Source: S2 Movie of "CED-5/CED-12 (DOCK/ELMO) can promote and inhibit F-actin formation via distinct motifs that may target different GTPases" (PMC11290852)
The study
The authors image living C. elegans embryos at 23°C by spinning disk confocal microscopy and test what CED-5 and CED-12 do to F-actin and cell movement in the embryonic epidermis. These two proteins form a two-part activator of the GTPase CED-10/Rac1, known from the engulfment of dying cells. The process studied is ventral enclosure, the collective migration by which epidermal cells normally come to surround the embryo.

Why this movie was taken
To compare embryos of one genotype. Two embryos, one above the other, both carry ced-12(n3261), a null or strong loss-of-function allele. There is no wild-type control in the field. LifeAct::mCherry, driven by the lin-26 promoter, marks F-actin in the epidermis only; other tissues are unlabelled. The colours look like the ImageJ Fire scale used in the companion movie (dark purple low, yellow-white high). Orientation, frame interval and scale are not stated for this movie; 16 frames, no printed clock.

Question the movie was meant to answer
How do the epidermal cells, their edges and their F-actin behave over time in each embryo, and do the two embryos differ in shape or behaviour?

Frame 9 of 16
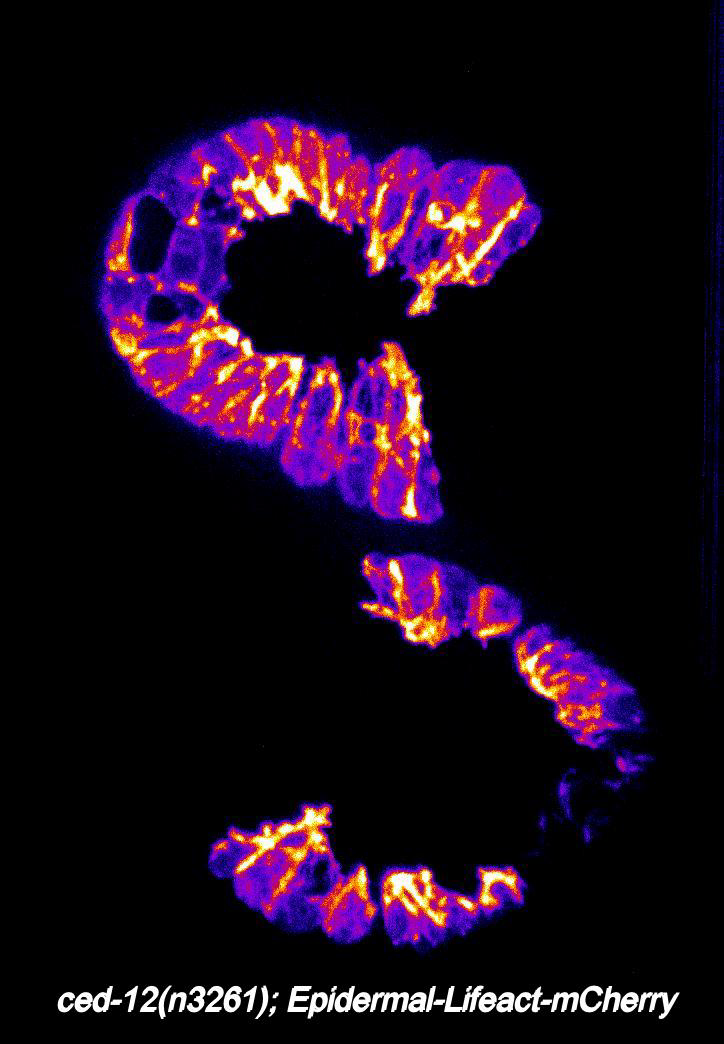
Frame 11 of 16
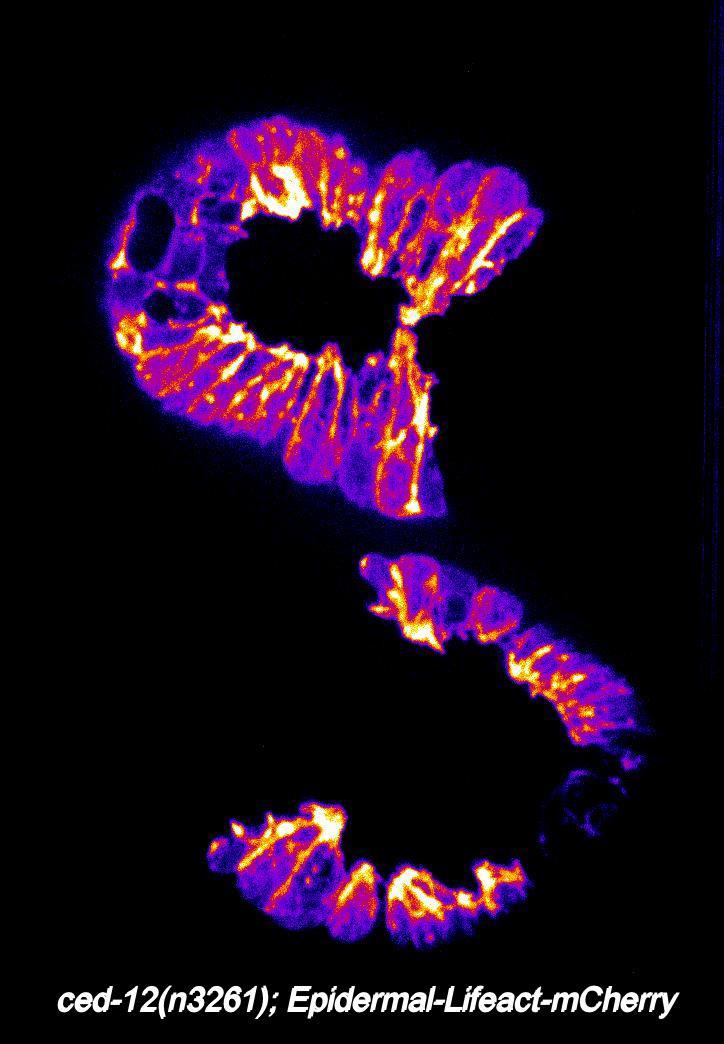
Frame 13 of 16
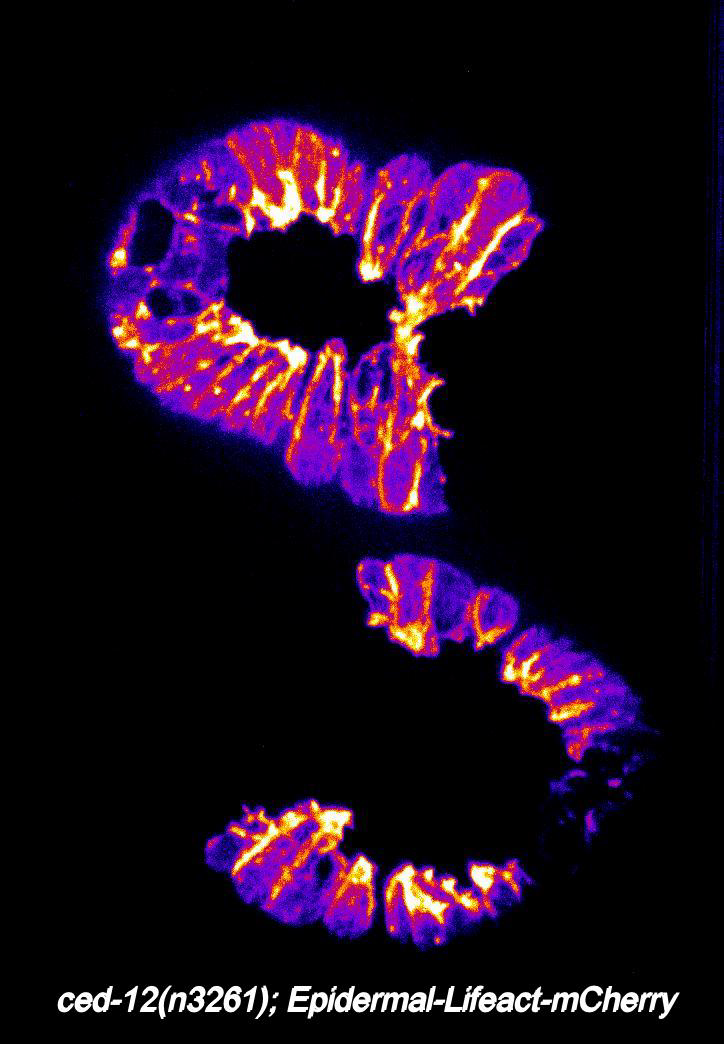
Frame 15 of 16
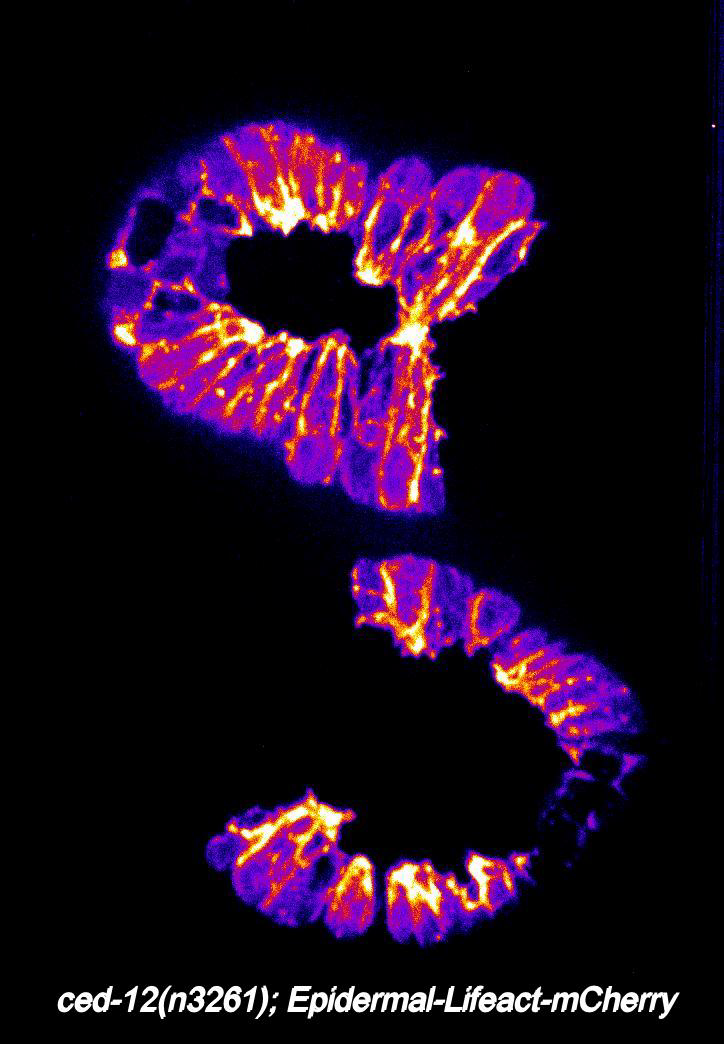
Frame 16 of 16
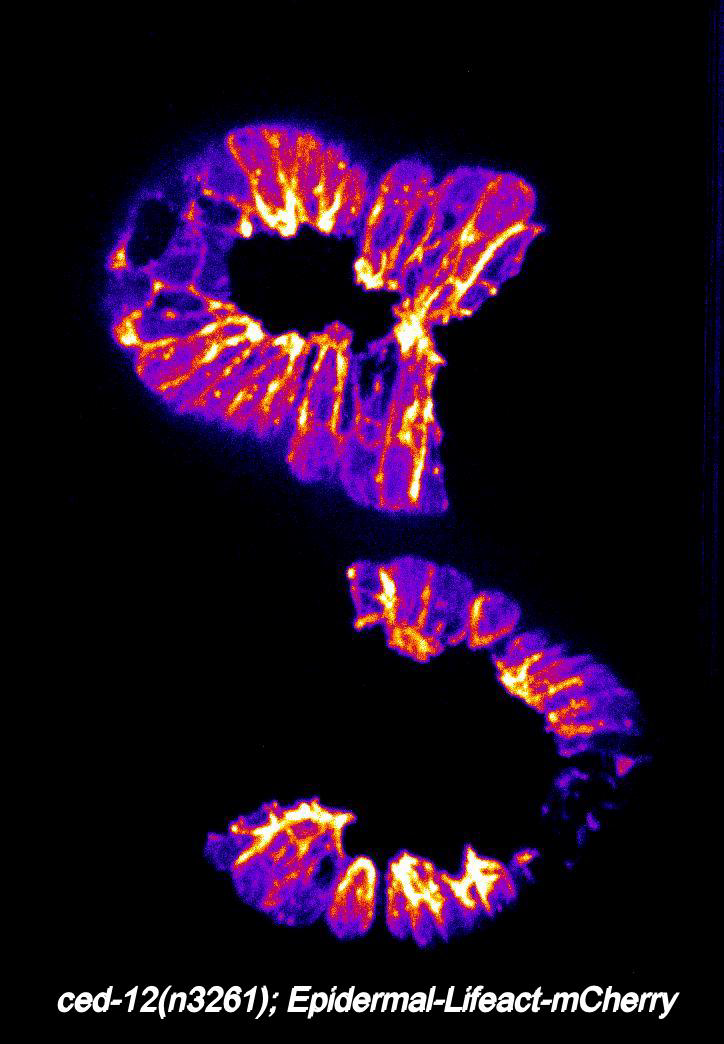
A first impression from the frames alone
The pocket narrows between flanks while its closed-end wall stays almost fixed. Seen: by eye the flank-to-flank width of the pocket keeps falling after the tips meet, but the dim wall at the joined end hardly advances and the distance from that wall to the bridge changes little, so the hole becomes relatively elongated. Known: pocket closure is described as purse-string-like, and a ring under uniform tension would tend to draw in all sides. Inference: in this window the pull or migration is directional, carried by the lateral cells, or the closed end resists. The notes treat the pocket as one area and do not separate the two axes.

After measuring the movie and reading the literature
Belly gap closes from its sides, not tail
In one worm embryo lacking CED-12, the last uncovered belly patch grows more elongated as its left and right edges close in while its tail-end edge stays nearly still in the image, but another embryo of the same genotype grew rounder over the three frames filmed after its edges met.

What counts against the claim comes first. The pocket becomes more elongated after contact in 2 of 3 embryos that can be tested, and in only 1 of 2 ced-12 nulls. The S1 null rounds up over its three closed frames (1.18 to 1.08), while the GAP mutant elongates (1.23 to 1.56) and the control never closes on film. No depth data, myosin marker or margin cut exists, so mechanism is untested.

During ventral enclosure the epidermis spreads over the belly from both sides. Anterior leading cells meet first, leaving a pocket usually described as closing by a purse-string-like process. The reader saw this pocket narrow while its tail-end wall hardly moved.

In that embryo the observation holds. The outline is closed from frame 11, not 9. From frame 11 to 16 the short axis falls 21% and the long axis 7%; aspect ratio rises from 1.49 to 1.73, and rises at 7 of 7 thresholds after a small initial dip. Over frames 9-16 the flanks advance 2.5-2.9 px per frame and the wall 0.0 [-0.5, 0.75]. The tail patch registers to about 1 px against about 20 px for the flanks, so drift is not the cause.

Flank-dominated narrowing itself is general in what I measured: 4 of 4 embryos, including one control, mostly before contact. It is what left-right enclosure should look like. In S1 the wall values are noisy and depend on threshold, and the registration check there failed, so that support is weaker.

The inference to a directional pull or a resistant end cannot be decided. A mouse gap-closure model supports the idea that a purse string alone rounds a gap and crawling elongates it. But a ring with an anchored tail, or tail motion hidden by curvature, would look the same. Tail signal falls from 282 to 213, its outer outline moves in 8 px, and the wall advances 3-4 px at the very end. The dim wall may not be the free margin, since dark holes lie near the corpses drawn in Fig 4B (inference).

All figures of the source paper were viewed; none plots pocket axes. Related worm papers describe myosin converging at the midline and posterior cells sealing without leading cells. Two key older studies could not be read, so absence in print is weakly supported. This is a real but small measurement of expected enclosure, with inconsistent repeats. Z-stacks of more embryos, followed to full closure in wild type, are needed.

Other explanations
1. Projection or focus hides tail-wall advance. For: dim wall, falling tail signal, outer outline moves in 8 px. Against: tail cell borders stay registered to about 1 px in S2. About 35% as a material contributor.
2. Ring tension with a resistant tail end. Same outline; untestable here. About 20%.
3. The dim wall is not the free pocket margin but other lin-26-positive or engulfing tail cells at another depth; dark holes lie near the C4/C5 corpses drawn in Fig 4B (inference). About 20%.
4. Shape depends on starting geometry or the short film: the S1 null begins nearly round (1.18) and the other two more elongated (1.2-1.5). About 30%.
5. ced-12 specific. Against: the control also narrows 45-48% with a slow wall before contact, and the two nulls disagree after contact. About 5%; but n is one control and no post-contact control, so it is not excluded for the closed phase.
6. Uniform purse string as sole mechanism. Against in the main and GAP embryos; the S1 null is compatible. About 10%.
7. Threshold artefact. Against: 7 of 7 thresholds agree. Under 5%.
Probabilities overlap.

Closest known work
Nearest opened: PMC8126771, mouse hindbrain neuropore: length, width and aspect ratio measured, purse string lowers and crawling raises the ratio in a model. Same logic; differs in animal and in that both ends zipper.
PMC7151205 (opened) and PMC13072950 (opened): C. elegans reviews; leading cells, then purse-string-like pocket closure with neuroblast help; no axis-resolved pocket measurement in the passages read.
PMC7710025 (opened): pocket-cell myosin puncta converge at the ventral midline.
PMC2274882 (opened): in plc-1 mutants posterior cells can seal when leading cells fail.
PMC4510701 (not opened; abstract): gap geometry affects closure mechanism.
Wernike 2016 and Williams-Masson 1997/1998 were not read and may contain the measurement.
Left as new: only the two-axis pocket measurement in one embryo, with mixed repeats.

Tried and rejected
First segmentation was seeded in tissue and meaningless (replaced by). A radial ray-cast crashed (replaced by). In S1 the outer tail edge hit the search limit in control and GAP embryos, so it is not used. S1 registration failed its own check: flank patches gave only about 1-5 px although width fell by 32-48%, so the S1 tail shifts (up to 3.9 px) are not used as evidence. The S1 GAP segmentation at frame 10 closes only at the lowest threshold. An earlier statement that the S1 null barely elongates is withdrawn: it rounds up. Also rejected: whole-stage drift and threshold choice in S2. S2 scale and interval are not stated, so speeds stay in px/frame.

